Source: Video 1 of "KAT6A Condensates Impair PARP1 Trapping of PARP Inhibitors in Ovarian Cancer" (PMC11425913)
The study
The authors use human ovarian cancer cell lines, patient tumours and mouse xenografts to ask whether the lysine acetyltransferase KAT6A plays a part in resistance to PARP inhibitors, and whether its behaviour depends on a predicted disordered region (amino acids 778–1478).

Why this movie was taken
It shows full-length KAT6A tagged with GFP (green) in SKOV3-R, a resistant line made by exposing SKOV3 cells to a lethal dose of olaparib for two weeks. A companion movie shows KAT6A lacking the disordered region. Green reports where the tagged protein is; there is no other colour and no nuclear marker. Single panel, Leica confocal microscope. Scale bar appears to read 3 µm. There are 32 frames; the frame interval is neither printed nor stated, and it is not stated outright whether the frames are time points or focal planes. No drug addition or bleaching is mentioned for this movie.

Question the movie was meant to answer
How is GFP-KAT6A distributed in these cells, and does its pattern change across the frames?

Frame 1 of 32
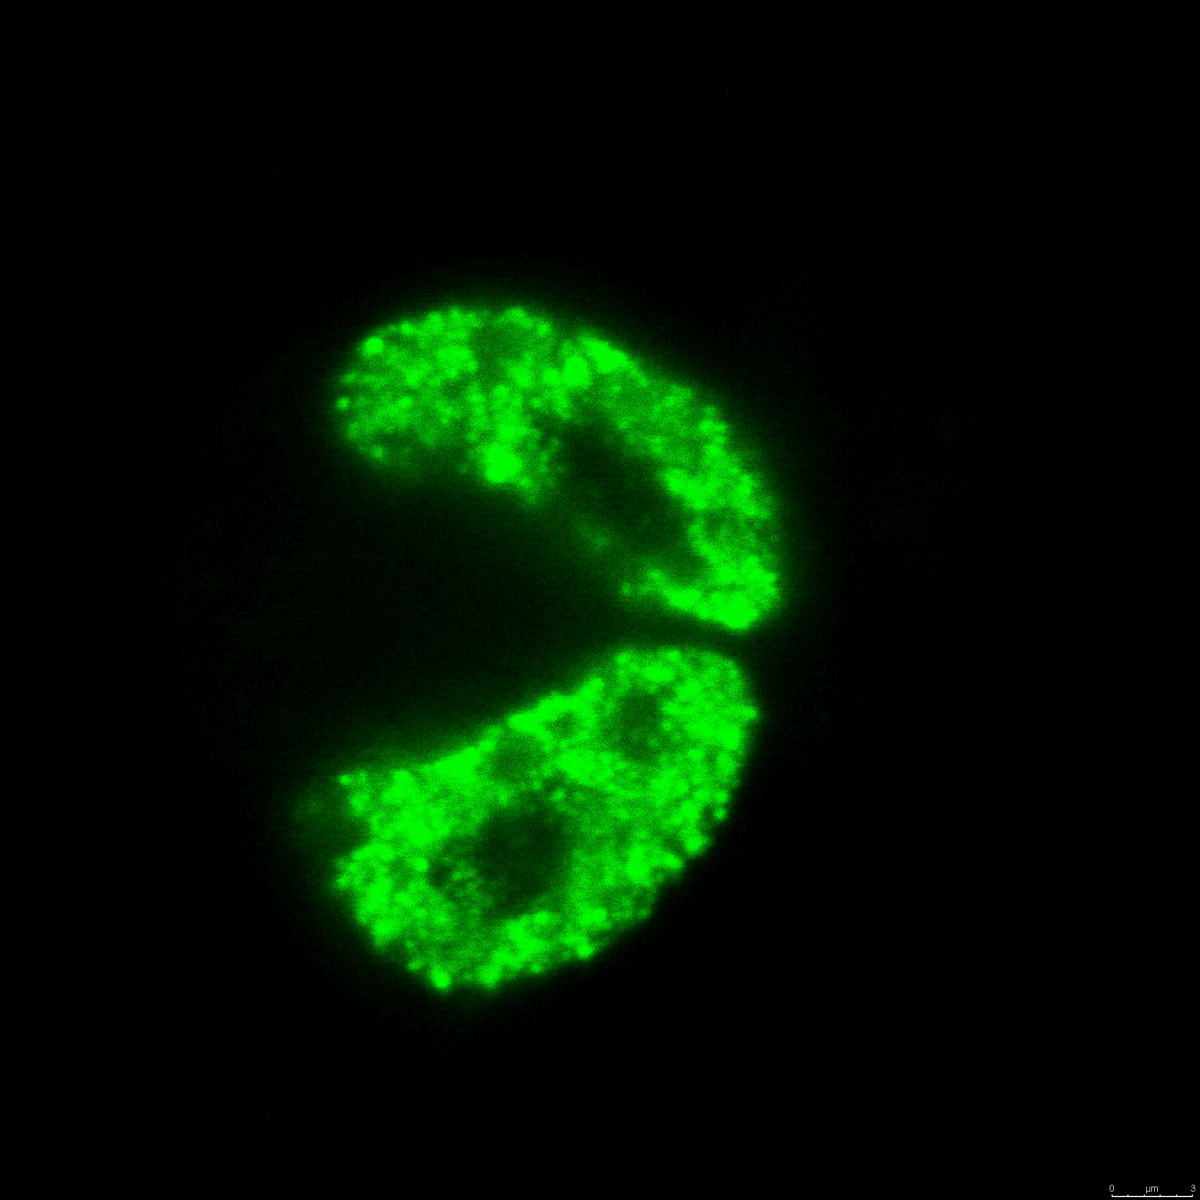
KAT6A is a histone acetyltransferase. Other work shows that it joins BRPF-family scaffolds, ING5 and MEAF6, docks on histone H3 tails through its paired PHD fingers, and acetylates H3, notably lysine 23, to support transcription. Its long disordered stretch could also let molecules make many weak contacts and gather into condensates. The experiment asks whether full-length GFP-KAT6A does this in olaparib-selected ovarian cancer cells, and whether the pattern holds across the frames.

At the start, GFP-KAT6A is concentrated in two compartments almost certainly nuclei, judging by their size (the lower is roughly 18 µm long), sharp edges and near-empty surroundings. They could belong to neighbouring cells or one binucleate cell; without a membrane marker I cannot tell. Inside, the protein is uneven: many sub-micrometre puncta and merged patches sit within a dimmer nucleoplasmic pool, many near the nuclear edge. It is depleted from rounded areas up to a few micrometres wide, probably nucleoli, although the upper nucleus's large gap may partly reflect its folded shape.

This fits KAT6A bound to chromatin domains, gathered in condensates, or both. One frame cannot separate these, and overexpression could exaggerate clustering; the brightest patches look saturated, hiding differences in concentration within them.

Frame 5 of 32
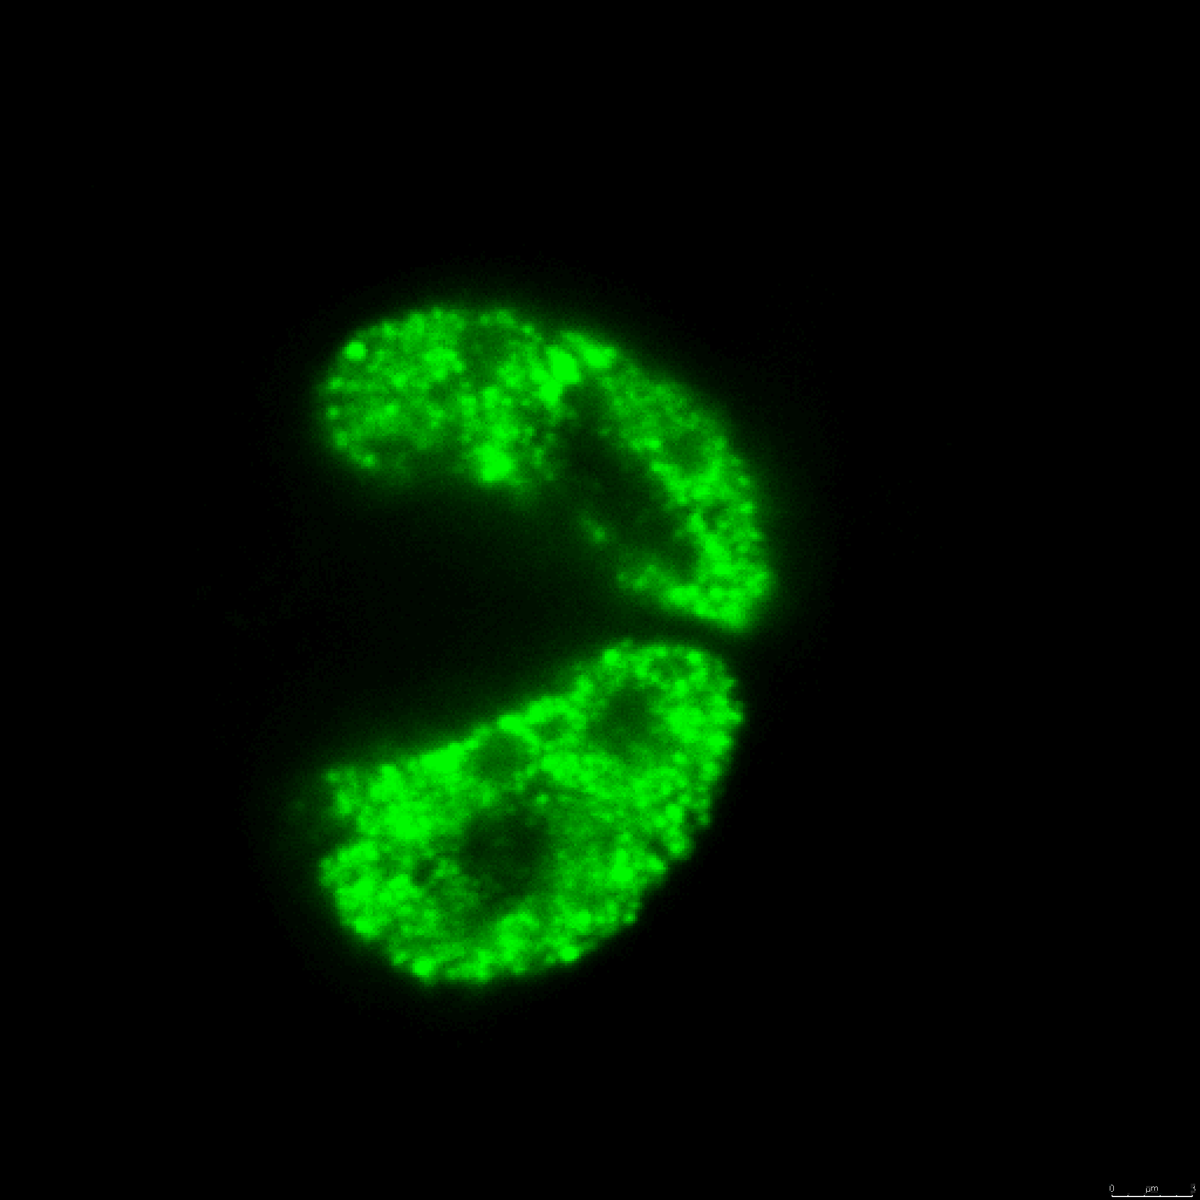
GFP-KAT6A stays nuclear and clustered. The large protein-poor regions, probably nucleoli, remain, and several landmarks can be followed: the compact punctum at the far end of the upper nucleus, the cluster beside its fold and beads along the lower nucleus's edge. Such persistence fits clusters held in place by chromatin, by their own cohesion, or both; it does not rule out fast exchange of molecules within each cluster.

Finer detail does change. A small depleted pocket becomes clear near the lower nucleus's end facing its neighbour, and the saturated tip of the upper nucleus now resolves into separate puncta. KAT6A may be redistributing locally, but a slight focus shift or bleaching could do the same, and I see no clear fusion or splitting.

Most of the pattern shifts about 0.6 µm sideways, progressively, while the upper nucleus's tip barely moves. The steady shift favours time points with drift or cell movement, and the unequal part hints at slight deformation or refocusing, though closely spaced focal planes remain possible.

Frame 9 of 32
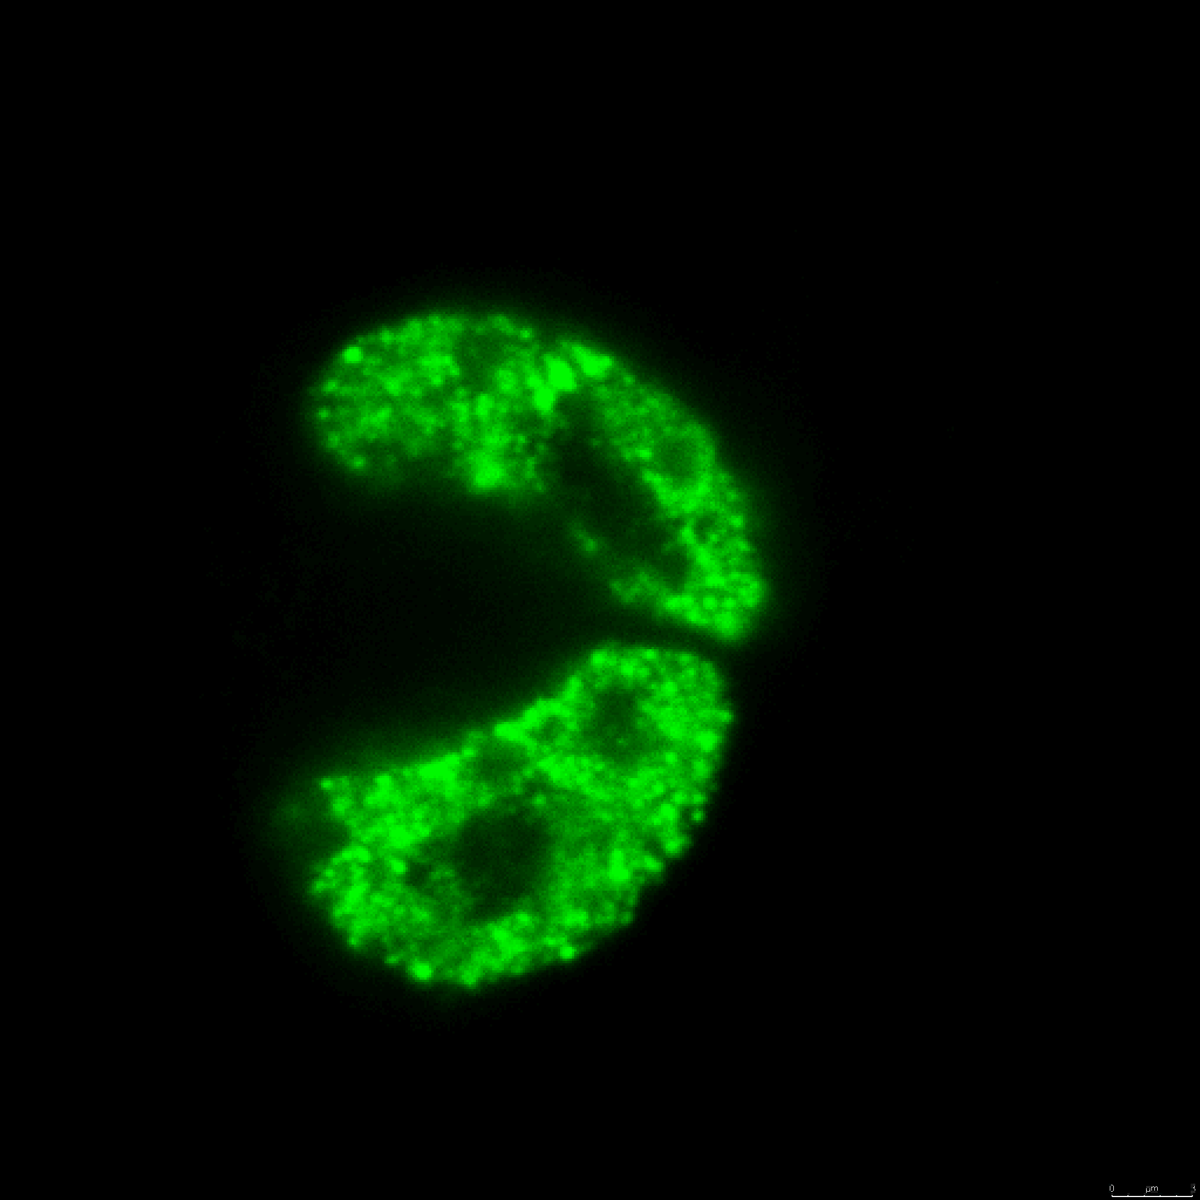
GFP-KAT6A keeps its clustered nuclear pattern: the compact punctum at the upper nucleus's far end, the patches beside its fold and the beads on the lower nucleus's outer edge all remain identifiable. I see no clear fusion, dissolution or loss into the surrounding cytoplasm, so the large-scale arrangement is stable across these frames.

The protein-poor regions change unequally. The lower nucleus's central void and a rounded area in the upper nucleus become better defined, while another void along the lower nucleus's inner edge shrinks. The small pocket noted at frame 5 fades within a frame or two, weakening the idea that it marked lasting redistribution. A dim lobe beyond the lower nucleus's notch also becomes clearer, probably nucleus lying slightly out of focus.

The nuclei's facing ends shift by about 0.4 µm, but several landmarks elsewhere move much less. Slight nuclear rotation or deformation, or a changing focal plane, explains this better than uniform drift, so my earlier leaning toward time points is less secure.

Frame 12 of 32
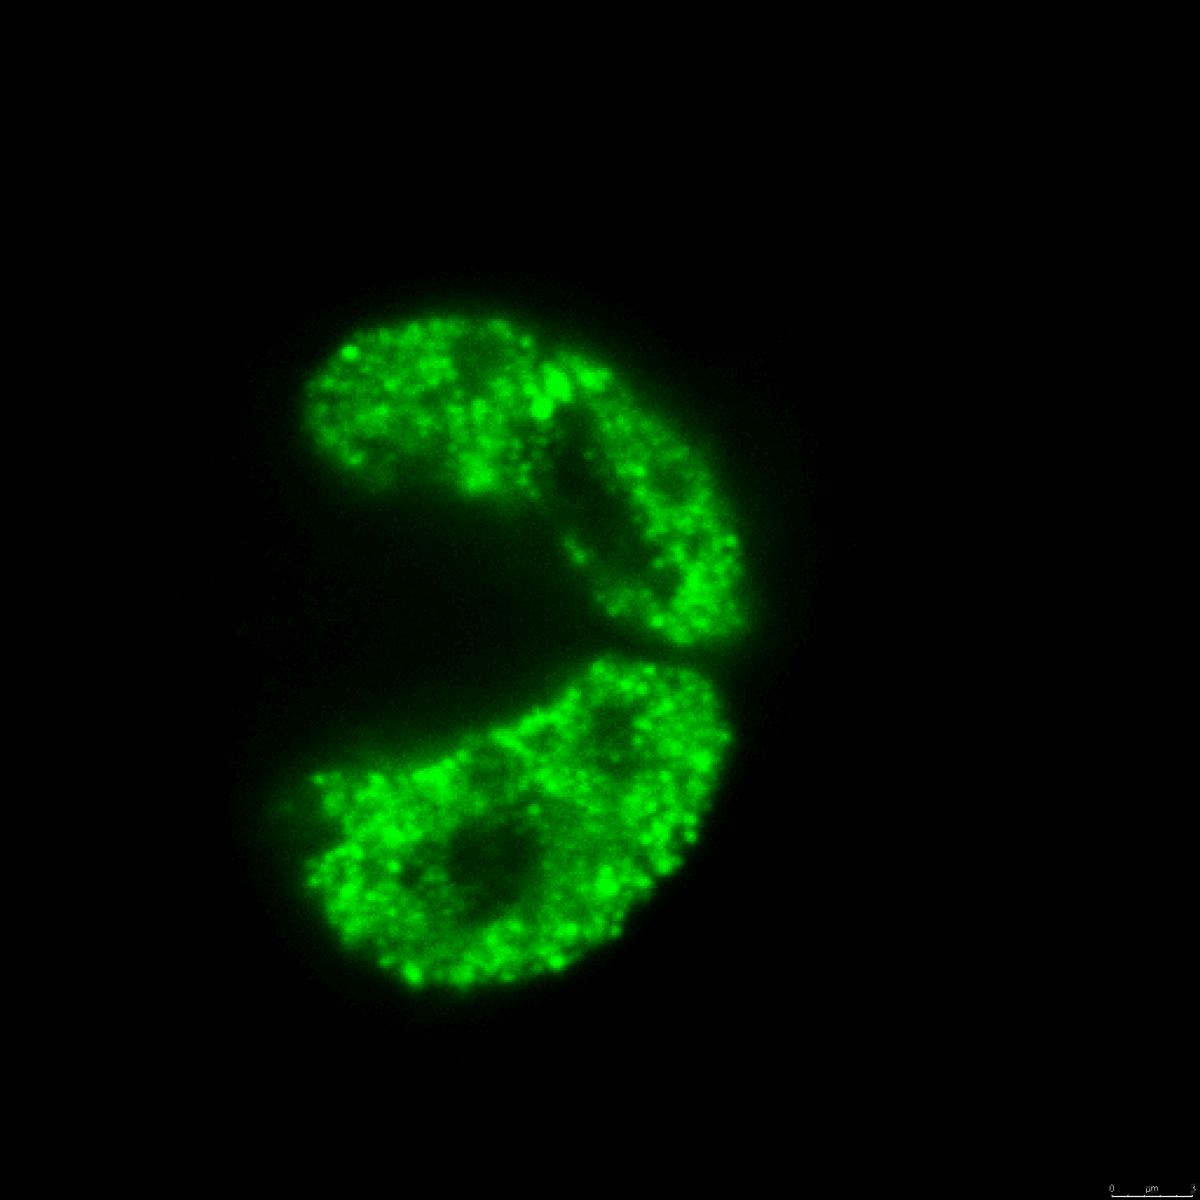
Each nucleus appears to turn slightly within its own place while GFP-KAT6A stays clustered. Clusters on the convex side and near the facing ends shift by about 0.6–0.8 µm, whereas those at the far ends barely follow, which amounts to about 3° in each nucleus. The line joining the two nuclei does not turn, so this is not one rigid body rotating; each nucleus is rolling, shearing or tilting in the same sense. A shared pull from the cell or cells around them could do that, as could a tilting focal plane, so time points remain likely but not proven.

The clusters keep their neighbours, which fits attachment to the nuclear interior. Fine detail changes most at the upper nucleus's facing tip, where between frames 10 and 11 the bright tip gives way to a different set of puncta, as when a neighbouring layer comes into focus. Beside the upper nucleus's fold, one elongated patch looks rounder by frames 11–12, but its core is clipped at the display's maximum, so brightening cannot be judged. A small ring-like pocket in the limb below becomes shallower by frame 12 without closing. Rounding would suit a liquid-like condensate, but refocusing explains all of this too, and I see no clear fusion.

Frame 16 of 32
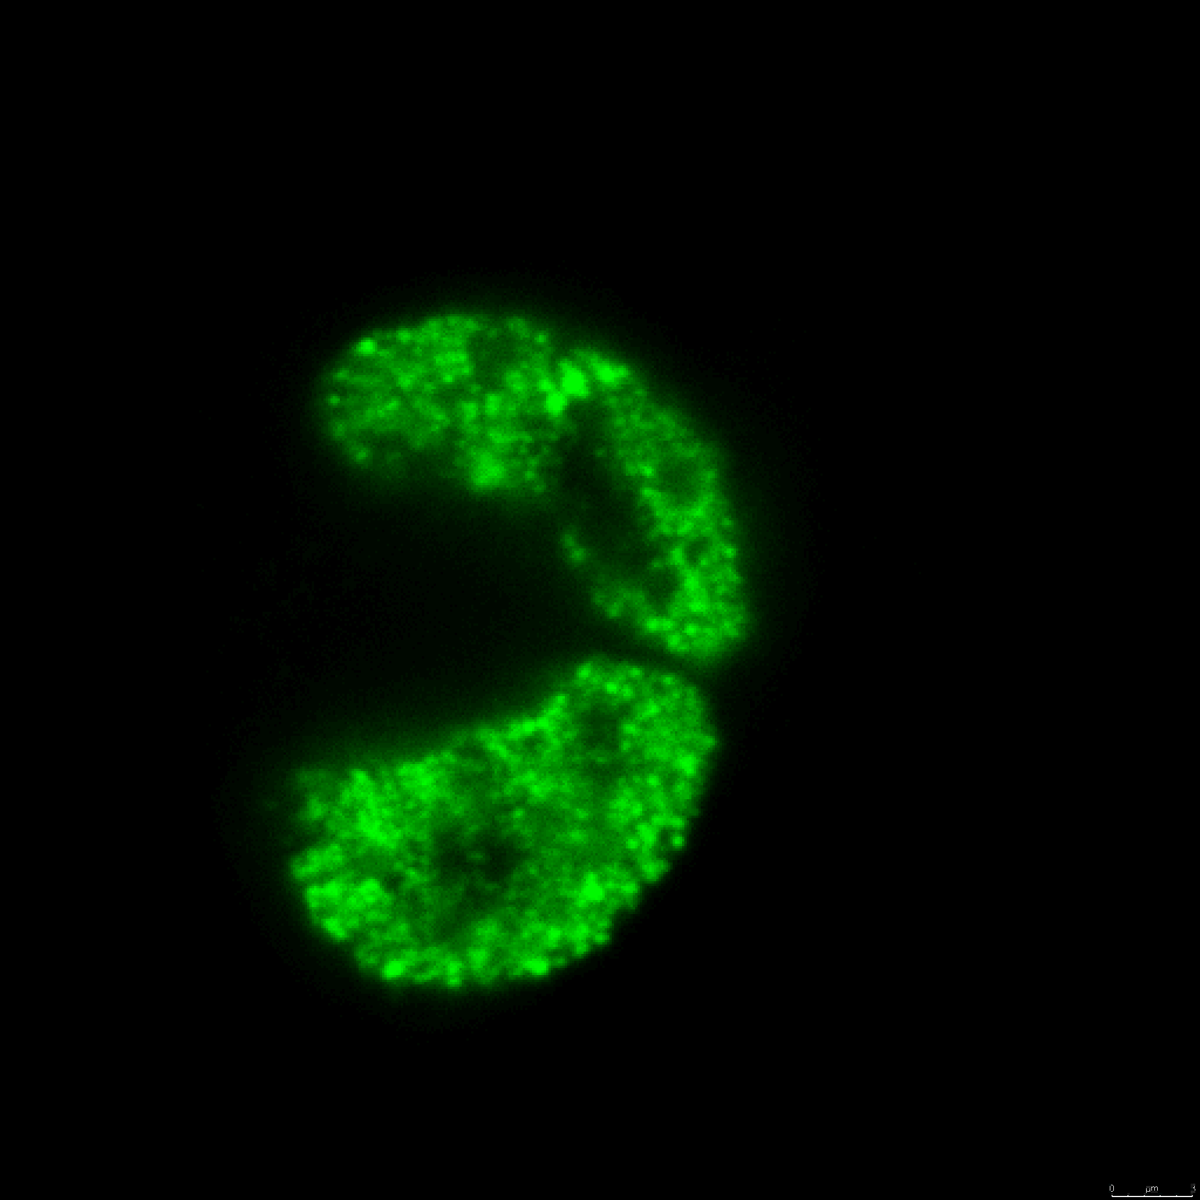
The two nuclei now swing round as a pair, carrying their GFP-KAT6A clusters with them. Over these frames the upper nucleus's compact punctum and fold clusters move about 0.5–0.6 µm one way, while the beads along the lower nucleus's outer edge move about 0.55–0.7 µm the opposite way. Unlike the previous interval, the line joining the nuclei turns, by roughly 3.7°, and nearly all of it builds up in steps after frame 13, strengthening the case for time points. The lower nucleus mostly slides while the upper one also turns and shears, so some deformation accompanies the swing. Probably one cell or an attached pair is turning, though rotation of the sample would contribute in the same way. Most clusters hold their positions relative to one another, as expected if chromatin or the nuclear interior anchors them.

The lower nucleus's large void, probably a nucleolus, loses its crisp outline and acquires dim internal signal, its dark area falling from about 9 to 5 µm², while a punctum on its rim fades. KAT6A could be entering, but the nucleolus rolling or slipping out of focus is likelier. A small pocket nearby deepens by frame 14 and then fades, again without clear fusion or dissolution of clusters.

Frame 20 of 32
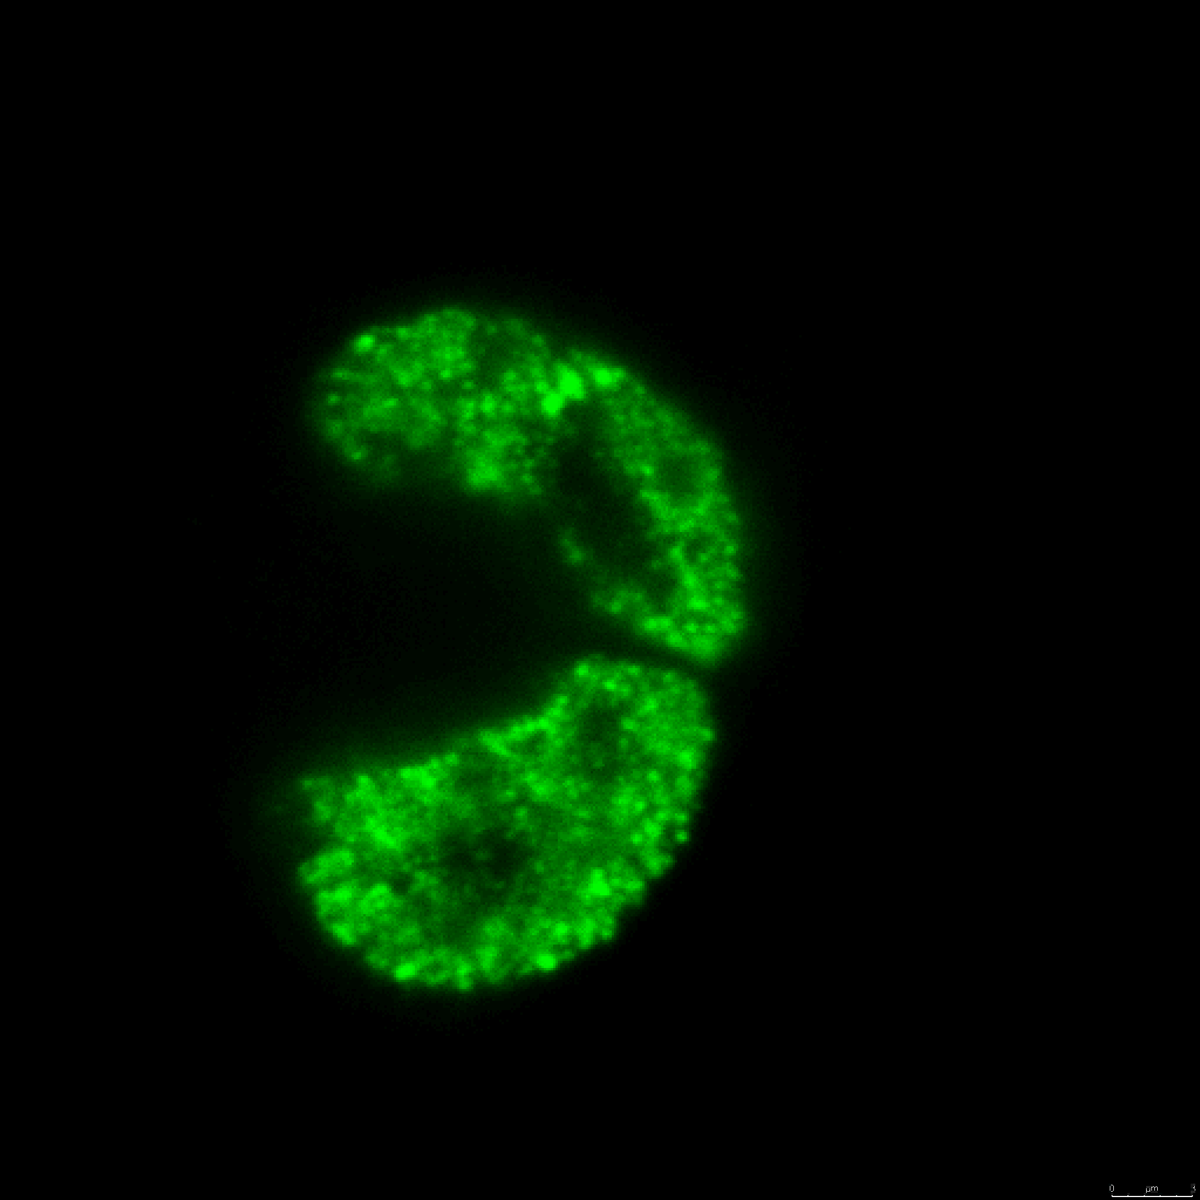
The nuclei stop their swing and turn back slightly, while GFP-KAT6A keeps its clustered arrangement. Clusters along the lower nucleus's outer edge return by about 0.2–0.4 µm, opposite to their previous direction, whereas those in the upper nucleus shift only about 0.1 µm. The line joining the nuclei turns back about 1°, nearly all of it in a single step between frames 17 and 18, and the pair is almost still otherwise. A reversal suits rocking of a cell or attached pair, or of the sample, better than one sustained turn. The lower nucleus moves more than the upper, so the two are not rigidly coupled.

The fold clusters, the outer-edge beads and a small ring of beads around a dark pocket there all keep their neighbours, strengthening the idea that the nuclear interior, probably chromatin, holds KAT6A clusters in place. Freely drifting droplets would be expected to change neighbours or merge, and I see neither.

The lower nucleus's small inner pocket sharpens at frames 17–18, then softens again, which suits slight refocusing. A patch at the upper nucleus's concave edge dims by frame 20, but only about as much as the nucleus as a whole, so bleaching or focus explains it better than local dispersal of KAT6A.

